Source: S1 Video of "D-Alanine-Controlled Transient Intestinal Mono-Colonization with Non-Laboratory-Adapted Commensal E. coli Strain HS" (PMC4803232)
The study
The authors build a mutant of the gut commensal E. coli HS (ΔmetC Δalr ΔdadX Δasd) that cannot make D-alanine or meso-diaminopimelic acid (Dap), two building blocks of the peptidoglycan cell wall, and test how it behaves in culture and in germ-free mice.

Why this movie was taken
It belongs to the motility tracking of this flagellated mutant after transfer to medium without the two supplements (the caption does not name the condition; the text indicates unsupplemented medium). Bacteria carry a plasmid expressing eGFP in the cytoplasm (green), were grown with D-Ala and Dap, then diluted into soft agar medium, which slows swimming, and filmed live, by the text with a 2-photon microscope (20X objective, heated stage, three z-planes 3 µm apart). Single panel, volume-rendered. The printed clock runs from 0 to 11 min, about 4 s per frame over 166 frames; the time since transfer is not printed. Scale bar 6 µm. By the caption, a red circle marks one bacterium of interest and a white arrow a moment the authors point out.

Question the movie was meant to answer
How do the movement, shape and GFP signal of individual bacteria behave over time without D-Ala and Dap?

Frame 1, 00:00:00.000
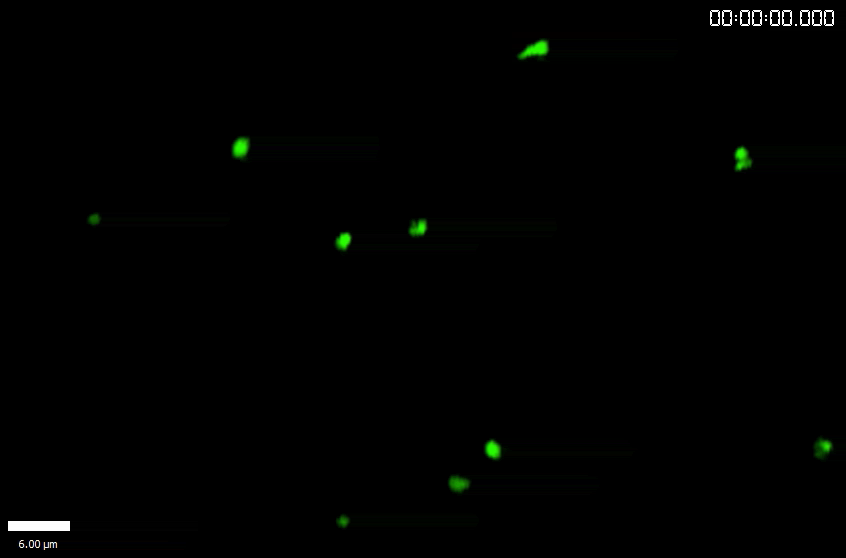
Each of the roughly ten bacteria here is an *E. coli* HS cell holding eGFP in its cytoplasm, so the signal reports both where the cell is and whether its envelope still retains protein. That envelope resists turgor through peptidoglycan, whose peptides are cross-linked between D-Ala and Dap. Alr, DadX and, as a side activity, MetC supply D-Ala, while Asd feeds Dap synthesis, so this mutant must import both. In *E. coli* generally, when precursors run out while growth and wall-cutting enzymes continue, the wall weakens, and cells may bulge, round up and lyse. Swimming depends on the same envelope: proton flow across the inner membrane turns the flagellar motors, whose stators are anchored to peptidoglycan. The movie asks how long cells swim and keep their shape and eGFP without new wall material.

At this first time point the cells are dispersed and retain eGFP, so most probably still have intact membranes. Most are compact, about 1.5–2 µm, while one is longer and tapered and a few look two-lobed. These could be dividing, touching or deformed cells, but movement during scanning could also distort them. The dimmer cells may hold less eGFP or lie between the widely spaced focal planes. Motility cannot be judged yet.

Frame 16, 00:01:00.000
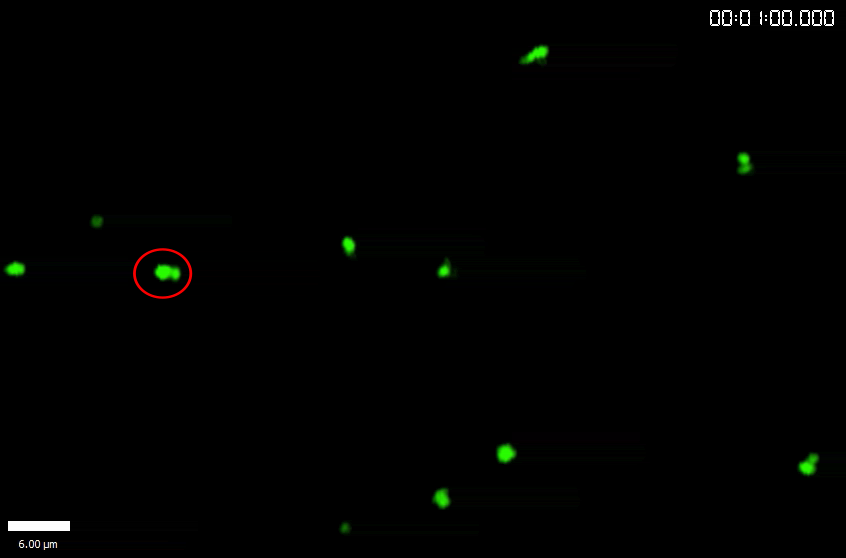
The bacteria are behaving as two populations, some moving through the soft agar and others nearly held in place, and none visibly loses its envelope this minute. The circled cell comes into view at about 00:28 as a rod about 3.5 µm long, then turns and moves roughly 8 µm in 28 s. That is far slower than *E. coli* swimming in liquid, but it is nearly three times the roughly 3 µm that the other loose cells' jitter would give. Weak motor drive against the agar, or a slow local current, is therefore more likely than Brownian motion alone. Several neighbours wander back and forth, while the tapered cell and the right-hand two-lobed cell barely move, probably trapped in agar or non-motile.

The circled cell keeps bright eGFP, so its apparent change from rod to shorter, two-lobed body probably reflects turning, division or movement between focal planes rather than wall failure. At 00:40 a dimmer copy of the rod lies parallel to it about 1.4 µm away, as one moving cell caught in two planes would. The stationary two-lobed cell keeps its form, favouring a dividing or attached pair over scan distortion. One bright compact cell disappears between 00:28 and 00:32, but departure from the imaged planes explains this as readily as lysis.

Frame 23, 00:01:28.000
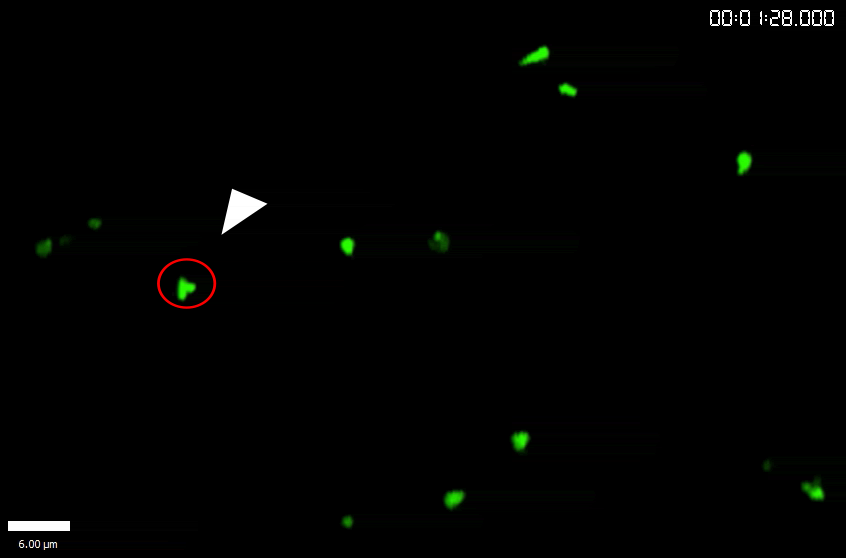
The circled bacterium still holds its eGFP, so its envelope has not visibly failed, but its outline keeps changing as it drifts only about 2.5 µm net. It passes from two-lobed to compact, then to an elongated body, and at the authors' arrow is a bent, three-lobed form. In wall-starved *E. coli* generally, a weakened side wall can bulge under turgor, and that is possible here. The reversals within seconds fit tumbling, or a dividing pair flexing, better than progressive ballooning; turning during the scan could add lobes.

Some bacteria probably still swim: bright cells appear and vanish between frames, as if crossing the thin imaged slab. The cell near the left edge and one near the centre dim over about 20 s; defocus or eGFP leakage could explain either, and neither bursts visibly. The nearly stationary two-lobed cell now looks like one body with a short tail, weakening my dividing-pair reading.

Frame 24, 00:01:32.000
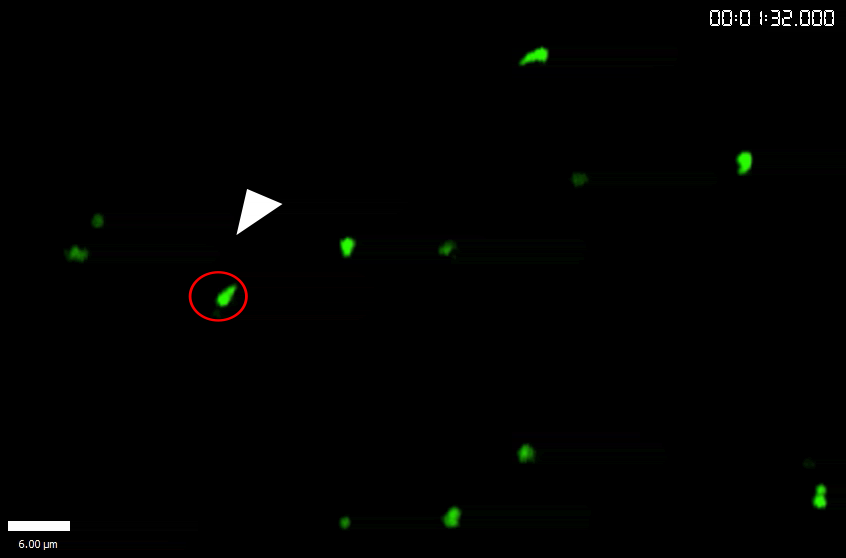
The circled bacterium makes a quick move and loses its three-lobed outline while keeping bright eGFP, so its inner membrane probably still holds. It advances about 4 µm in 4 s, further than its net drift over the preceding 28 s. That burst fits flagellar drive resuming after a tumble or a brief snag in the agar, although one step does not exclude diffusion.

It now appears as a single tapered rod about 2.5 µm long. In β-lactam-treated *E. coli* a bulge can form within seconds but then swells for minutes before lysis (PMC8372035), so one vanishing in 4 s would be unexpected. Turning or wriggling during the scan therefore explains the lobes better than wall failure, though a bulge could have rotated out of view. The very faint spot beside its lower end could be shed cytoplasm or a residual scan signal; I cannot tell which.

The top tapered cell and the hooked cell at right stay in place, as trapped or non-motile cells would. The compact bacterium near the tapered cell is gone; a dim cell about 8 µm away may be the same one, swimming out of focus.

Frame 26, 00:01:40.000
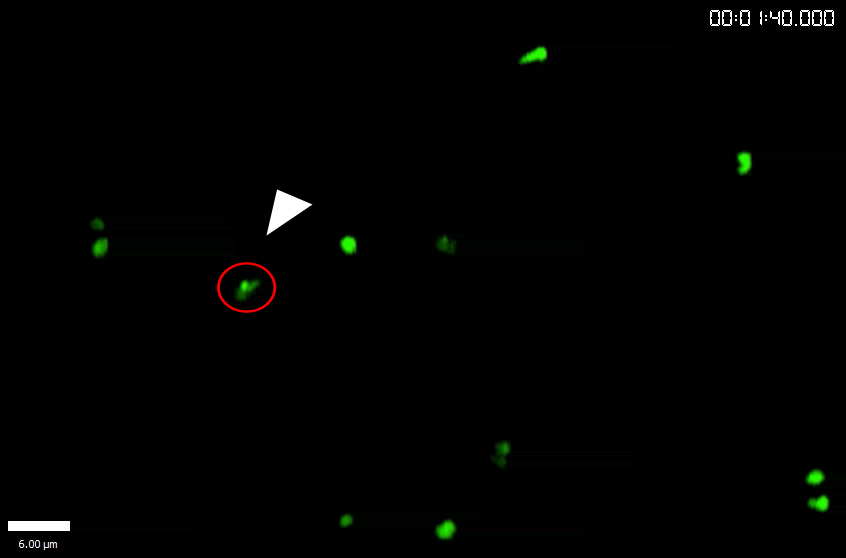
The circled bacterium slows to about 2 µm over 8 s, and its eGFP pattern shifts from one bright rod to a bright core with dim extensions, then to a small bright spot on a dimmer body. eGFP leaking through a failing envelope could do this. However, a cell turning or leaving focus would also dim, and three planes scanned in turn can show one moving cell as several lobes. That last possibility also offers a better account of its earlier three-lobed outline. The trapped tapered and hooked cells stay bright, so general bleaching is unlikely.

The dim cell near the centre brightens at 01:36, then dims again. Lost protein could not return that fast, so movement through focus explains its dimming better than leakage.

At lower right, the two-lobed bacterium gives way to two bodies about 2.5 µm apart. A faint neighbour was already just above it and probably moved into focus, so this need not be division. No cell visibly bursts.

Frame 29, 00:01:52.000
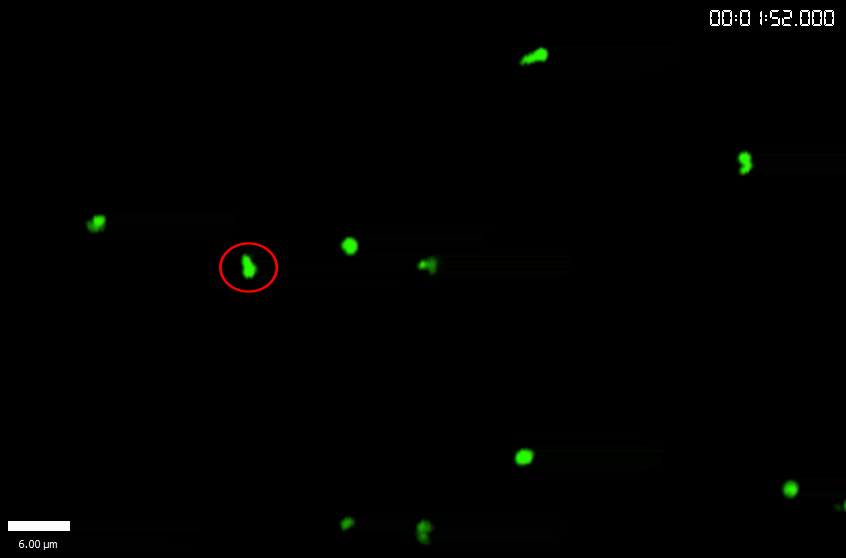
The circled bacterium regains bright eGFP by 01:44 and keeps it, so its dimming was not leakage through a failed envelope. Lost protein could not be replaced and become fluorescent in 4 s, but a cell turning or moving back into focus would brighten that fast. Its side lobe appears on one flank, then the other, and shrinks to a slight waist by 01:52. This again fits a short rod or dividing cell rolling between successive plane scans better than a fixed wall bulge, though a small bulge could hide in such views. The cell shifts only about 1–2 µm per 4 s, within Brownian range, so it gives no evidence of sustained swimming now.

A dim cell near the bottom centre also brightens over 8 s, while its left neighbour drifts about 2 µm and dims, again favouring focus changes. At lower right, the two bodies part to over 5 µm, so they are separate cells by now. The tapered and hooked cells remain trapped or non-motile.

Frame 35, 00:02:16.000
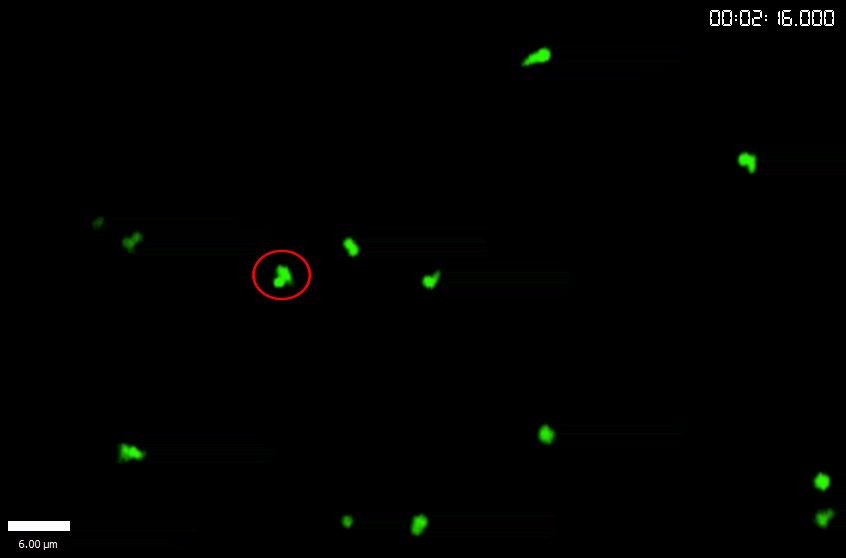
Active swimmers now show most clearly among these bacteria. At 02:12 a bright, curved cell appears between the tapered and hooked cells, with no source nearby, and is gone by 02:16. An elongated cell also appears at lower left and is probably the one about 11 µm further left 4 s later. Diffusion would move a cell only about 1–2 µm in that time, so flagellar drive, and thus membrane energy, probably persists in some cells.

The circled bacterium hovers until 02:08, then takes two nearly parallel steps of about 2.5 µm, roughly 5 µm in 8 s. That is more than the other loose cells usually cover, so it may be a short hop through the agar. It keeps its eGFP and looks three-lobed from 02:04 onward, but the lobes rearrange at every frame. A moving cell caught in three successive planes still explains this better than fixed bulges, although persistent deformity is possible.

At the left edge, a dim body stays put while a lobed one separates by over 3 µm: probably two overlapping cells, less likely shed cytoplasm. The hooked cell pivots in place, as if snagged.

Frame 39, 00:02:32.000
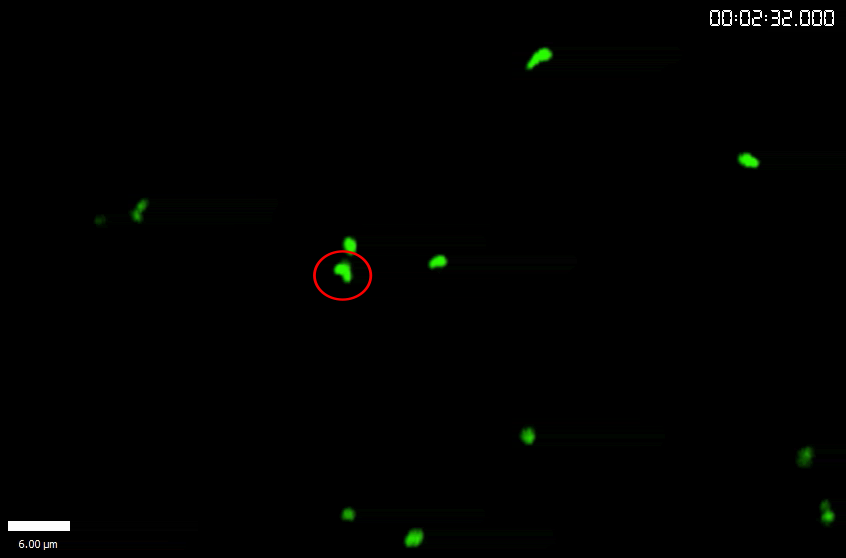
The circled bacterium keeps moving through the agar with its eGFP retained, so its inner membrane probably still holds. It advances in four steps of about 1–2 µm, all with the same rightward trend, covering about 6 µm in 16 s. With the two steps before them, this makes about 10 µm in 24 s, more than three times what the other loose cells' jitter would give. Such persistence suggests weak flagellar drive against the agar or carriage by a local current; chance alone fits it poorly, though the cell's own largest steps could occasionally add up this way. The neighbour it approaches shifts under 0.5 µm, so stage drift is excluded; that cell is probably trapped.

At 02:24 the circled cell appears as a bright body with a separate dim one, yet by 02:32 it is one bent body. Division or shed cytoplasm would not reverse like this, so successive plane scans of one moving cell fit better. The cell to its right likewise splits and rejoins, and the hooked cell becomes a plain rod, so its hook was probably orientation, not deformity.

The fast lower-left cell vanishes by 02:20, probably swimming out of the slab, though lysis is not excluded. The upper lower-right cell dims, which could be defocus or leakage.

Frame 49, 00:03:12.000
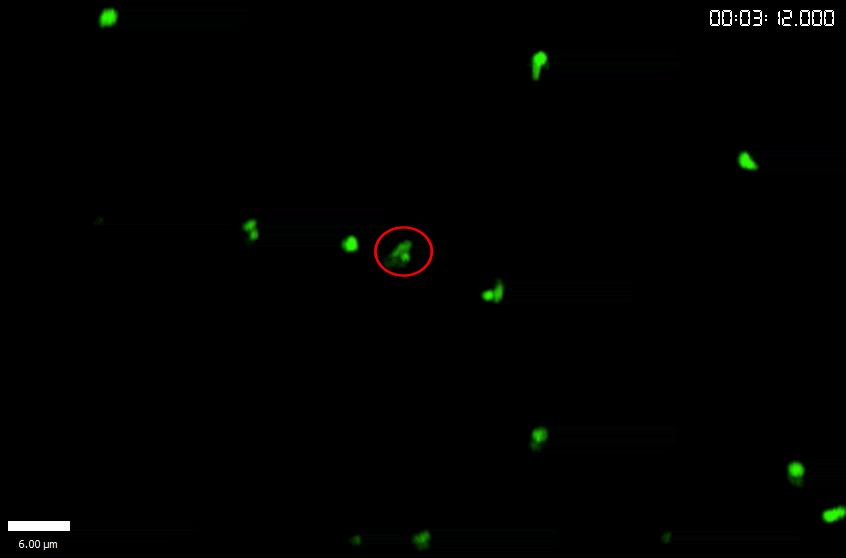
The circled bacterium works its way past its trapped neighbour, travelling about 6 µm net in 40 s. Since 00:32 it has moved about 30 µm rightward in 160 s, at least three times what diffusion would give, so its travel is biased. A cell to its left travels about 11 µm, nearly all of it rightward, and the one to its right moves rightward too, while the loose cells near the bottom do not. Flagellar drive could do this, but a direction shared by three loose cells makes a local fluid current in the agar at least as likely, and weakens my reading of the circled cell's persistence as swimming.

The circled cell dims at 02:52 and is bright again by 03:00, so leakage did not cause that loss. At 03:12 its eGFP is dim and spread over about 3 µm in several lobes; motion during scanning probably explains this, but envelope failure is not excluded. The upper lower-right cell regains brightness by 02:40, resolving its earlier dimming as defocus. The bottom-centre cells dim and stay dim, which remains ambiguous.

The top tapered cell pivots in place yet keeps a round head and thin tail. Because it hardly moves, this asymmetry is probably real, possibly a bulge from wall weakening, though a tilted rod could look similar.

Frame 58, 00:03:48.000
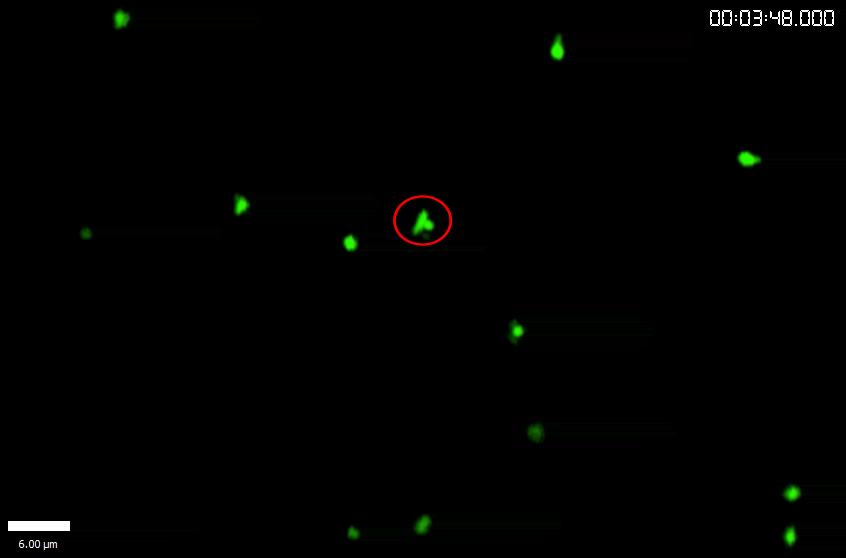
None of the bacteria shows lasting envelope failure, and the loose cells keep moving independently. The circled bacterium nearly fades at 03:28 but is bright again by 03:36 and a plain rod of about 2 µm at 03:44, before looking V-shaped 4 s later. Its still neighbour stays compact and bright throughout, so the lobes probably come from motion between plane scans rather than wall bulges. Its net travel is only about 3.5 µm, which Brownian motion could cover.

The cell on its left now turns back while the one on its right moves further away, which weakens my suggestion of a shared current. The top tapered cell also shifts about 2 µm, looks compact at 03:36 and ends tail-up, so I was too confident that it was trapped and truly asymmetric.

A bottom-centre cell recovers its eGFP signal by 03:28, making defocus the better reading of its dimming. An elongated cell seen only at 03:28 near the top right probably swam through the slab. The cell above bottom centre dims at 03:48; leakage remains possible there.

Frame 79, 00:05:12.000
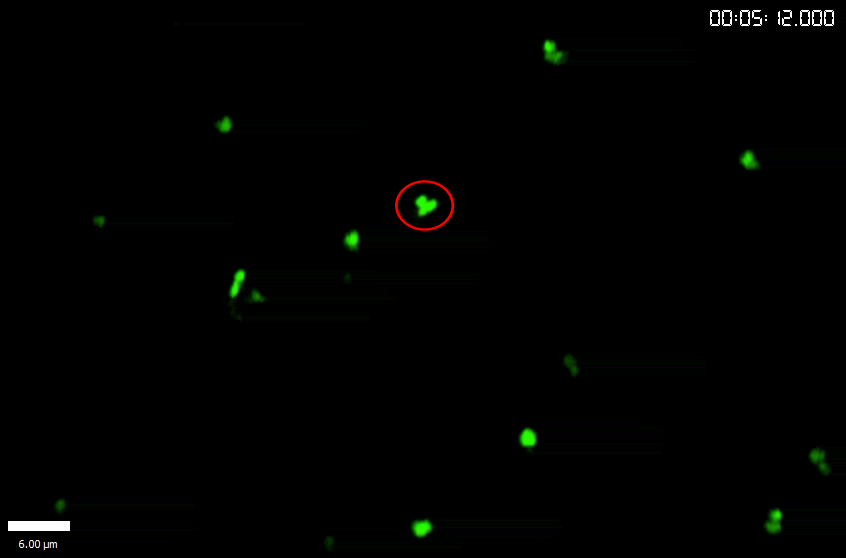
Several bacteria swim past during this stretch, so flagellar drive, and the membrane energy behind it, probably persists in some cells. Two bright two-lobed cells are present between the circled and bottom cells only at 04:04. A rod appears below the circled cell at 04:32, and a like one lies about 7 µm further right at 04:36, then is gone. Curved or elongated cells flash into view on the left at 04:40 and 05:04. Diffusion would carry a cell only about 1–2 µm between frames.

The circled bacterium hovers instead, keeping bright eGFP and thus probably an intact inner membrane. It ends under 2 µm from its start, after one shift of about 4 µm up and partly back, within Brownian range. Its V-, heart- or three-lobed outline recurs for 84 s, so I may have dismissed real deformity, such as a mid-cell bulge or an undivided pair, too readily. The lobes still rearrange, it is a plain rod at 05:00, and other loose cells look lobed too, so movement between plane scans remains plausible.

The cell above bottom centre is bright again by 04:00, making defocus the better reading of its dimming. The cell on the left comes within about 2 µm of the trapped neighbour by 04:32, then backs away, showing no lasting attachment. None visibly bursts.

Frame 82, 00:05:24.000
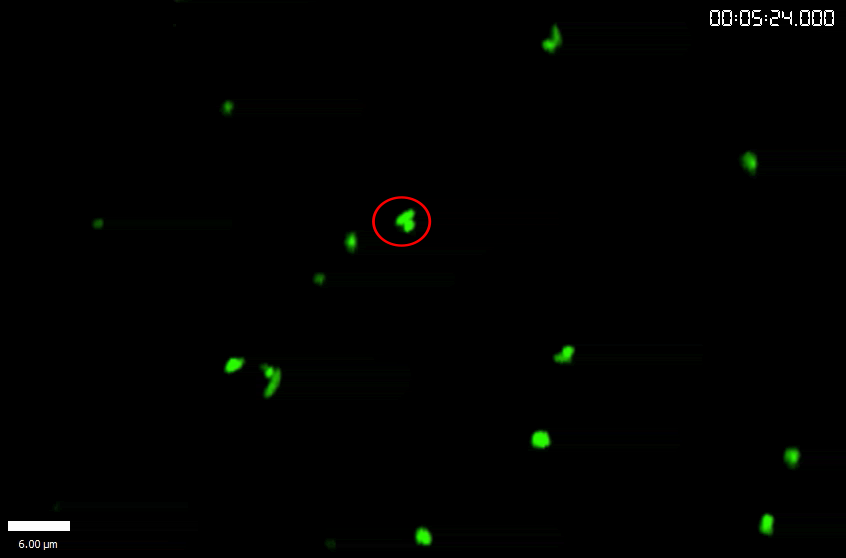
Some bacteria are still swimming, so they probably retain the membrane energy that drives flagella. A bright rod and a dimmer companion lie to the left of the circled cell at 05:12 and are gone 4 s later. Two elongated, bent cells appear near there at 05:20 and travel at least 6 µm by 05:24, however the two are matched between frames. Diffusion would cover only about 2 µm, and slower neighbours argue against a shared current. They may be the same pair returning or new arrivals. Bending could reflect real curvature or swimming during the scan.

The circled bacterium drifts about 2.5 µm over 12 s, within Brownian range, and keeps bright eGFP. It goes from three-lobed to a single tapered rod at 05:20, then back to three lobes. This weakens the persistent deformity I raised last time, although rotation could briefly hide a bulge.

The dim two-lobed cell right of centre brightens by 05:16, as refocusing would produce. No cell visibly bursts.

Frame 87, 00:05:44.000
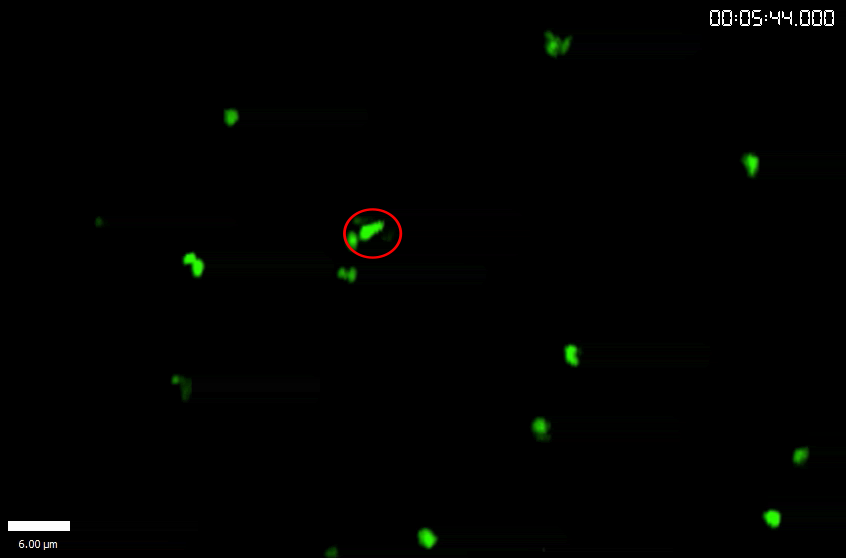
Some bacteria are still crossing the soft agar faster than diffusion would carry them, so flagellar drive, and the membrane energy behind it, probably persists in those cells. The two elongated cells at lower left are replaced within 4 s by faint fragments. Other bodies come and go nearby until a bright two-lobed cell appears at the left by 05:44, over 6 µm from the nearest likely source; identities are uncertain.

The circled bacterium moves about 3.5 µm between 05:28 and 05:32, hovers, then ends close beside its trapped neighbour, all within Brownian range. Its eGFP dims and splits, then brightens again by 05:40, and at 05:44 it is a rod about 2.5 µm long. This again favours motion between plane scans over leakage or a fixed bulge. Faint signal around the rod could be shed cytoplasm or residual scan signal. The two-lobed cell right of centre dims for 8 s and recovers, as defocus would produce. The cell above bottom centre dims and gains a faint lobe, so its roundness was not fixed.

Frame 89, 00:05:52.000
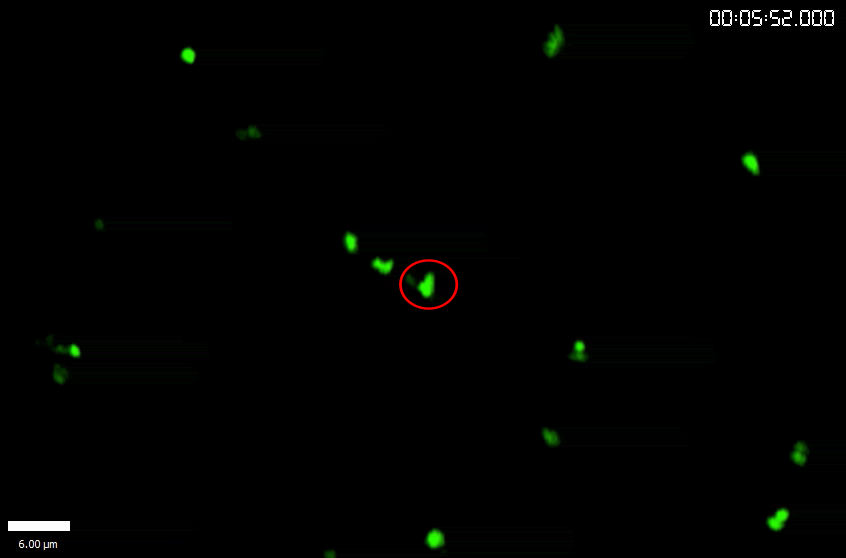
The circled bacterium makes its strongest case so far for active swimming, so it probably still has the membrane energy to turn its flagella. It moves about 4.5 µm, then 3 µm in nearly the same direction, for about 7.5 µm in 8 s, more than diffusion would usually carry it. The trapped neighbour beside its start stays put, excluding stage drift, but a loose cell also shifts about 3.5 µm rightward, so a local current or swapped identities remain possible. Its eGFP stays bright as it goes from rod to V to a tapered body, again favouring motion between plane scans over a fixed bulge.

The bright two-lobed cell at left vanishes within 4 s, while another pair appears near the left edge; whether these are the same cells or new arrivals, fast swimming is likely. A bright compact cell also appears at upper left by 05:52. The cell below it drifts and dims, ambiguous between defocus and leakage. The lowest right-hand cell becomes two-lobed, too briefly to call division.

